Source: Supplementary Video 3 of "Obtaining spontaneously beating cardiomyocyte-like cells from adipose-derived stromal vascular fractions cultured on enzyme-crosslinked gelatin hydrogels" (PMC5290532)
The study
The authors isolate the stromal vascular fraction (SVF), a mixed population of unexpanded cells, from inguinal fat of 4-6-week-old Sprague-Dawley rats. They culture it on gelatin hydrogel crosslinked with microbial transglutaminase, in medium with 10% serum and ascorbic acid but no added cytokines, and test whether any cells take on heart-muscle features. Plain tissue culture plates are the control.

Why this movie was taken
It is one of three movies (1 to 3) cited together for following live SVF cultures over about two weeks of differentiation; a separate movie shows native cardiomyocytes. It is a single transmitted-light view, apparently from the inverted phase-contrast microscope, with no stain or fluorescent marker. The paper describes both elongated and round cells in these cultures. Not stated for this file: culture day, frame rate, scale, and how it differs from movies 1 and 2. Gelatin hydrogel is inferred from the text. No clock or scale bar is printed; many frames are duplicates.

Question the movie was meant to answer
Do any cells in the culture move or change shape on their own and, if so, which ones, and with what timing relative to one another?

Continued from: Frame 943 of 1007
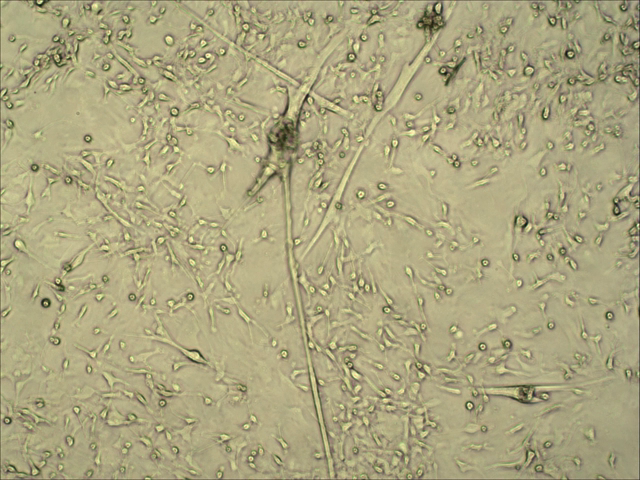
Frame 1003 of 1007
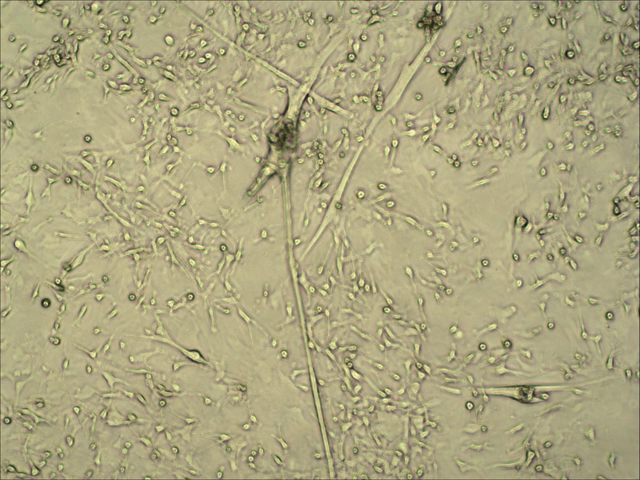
The clump-bearing strap is seen here only in its loose and partly released states. The clump and arm begin loose and become slightly looser still, with the strap straight. In the last new state the clump is partly drawn in and the arm's base a little fuller, while the strap below is very smooth and pale. That is the look of a release under way, strap before arm, so an activation probably passed unseen in between.

The order still fits either earlier calcium removal in the strap or continued pull from the clump and arm that straightens a passive span.

Across the movie, one elongated structure moves repeatedly, probably on its own, through the same closed sequence of shapes with a constant lag between strap and arm. The crossing strap, the thin process and a few attached small cells are tugged along; the short swollen strap stays still, and the oblique strap shows at most a trace of movement. No second active cell is seen, so synchrony between cells cannot be assessed. The recorded images are too sparse to give a beat rate, and nothing here establishes a cardiac rather than skeletal-like identity.

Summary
Among many small round and spindle-shaped SVF cells, one long, strap-like structure joined to a dark clump with a stubby arm repeatedly changes shape and recovers. It is probably a muscle-like cell or several joined cells. In known muscle, calcium lets myosin pull on actin, and calcium removal allows release; neither is visible here. The 1007 frames contain only about 58 distinct images, each usually repeated for 14-20 frames, so apparent rests and abrupt steps are not the cell's own timing. Those images fall on one closed sequence of shapes: the strap becomes scalloped, the clump and arm draw in, the strap pales, the arm and clump loosen, and the strap's edges darken again (for example 63-125, 573-601, 683-711, 711-745). The strap leads the arm by about a quarter of a cycle throughout. Cycles cannot be counted, because whole ones may fall between images. The crossing strap, a thin process and a few small cells attached nearby are tugged slightly with the clump; distant cells and the short swollen strap stay still.

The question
The movie answers this partly. One elongated structure moves repeatedly, probably on its own: frames 1-40 show a first reversible change and 711-792 a late one, and sharp, still distant cells argue against drift or refocusing. No small cell moves independently; a few near the strap, and the strap crossing the upper extension, are displaced by about half a pixel or less in time with it, most at the contact, as passive pulling would do. The short swollen strap shows no measurable movement, and the oblique strap at most a trace, too small to see by eye. Only one structure is active, so timing between cells cannot be compared. Within it, strap and arm keep a fixed lag. Successive images mostly advance the same way round the sequence (48 of 57 steps, by less than half a cycle), which fits a steadily repeating cycle, but several beat rates fit equally well and regularity is not proved. Nothing here establishes cardiac identity.

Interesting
First, strap and arm follow one cycle with a constant lag; had they moved as a single rigid tilt, the shapes would retrace one path. I am confident of the lag, less so of its direction, since sparse sampling can make a cycle appear to run backwards, and not of its cause. A wave of calcium along one cell, several cells in series, or a passive strap following a pull elsewhere could each give it. Calcium dye with imaging many times faster, membrane labelling and laser cutting between the parts would distinguish these.

Second, which pose is the contraction is not settled. In the drawn-in pose the clump shifts about one pixel toward its upper extension, away from the long strap, as if the extension shortens or the strap lengthens then; the loose pose could be when the long strap shortens. The shift is small but reproducible. Local calcium imaging with markers tracked along both parts would test it.

Third, the cell type is open. In mouse fat SVF cultures, thick multinucleated tube-shaped cells beat spontaneously and stopped without external calcium, a cardiac-like response, while thin tube-shaped cells were myogenin-positive [PMC4206990]; another mouse SVF study found beating cells with cardiac troponin T and separate, non-beating MyoD1-positive clusters [PMC7810870]. A skeletal myotube, perhaps from myogenic cells carried over with the fat, also remains plausible, since cultured rat myotubes contract spontaneously [PMC5095645]. Nuclear counts, myogenin and cardiac-specific troponin I staining, lineage tracing, and removal of external calcium would test it here; pacing each strap, dye transfer and connexin-43 staining would show why the oblique strap, close by, stays inactive.

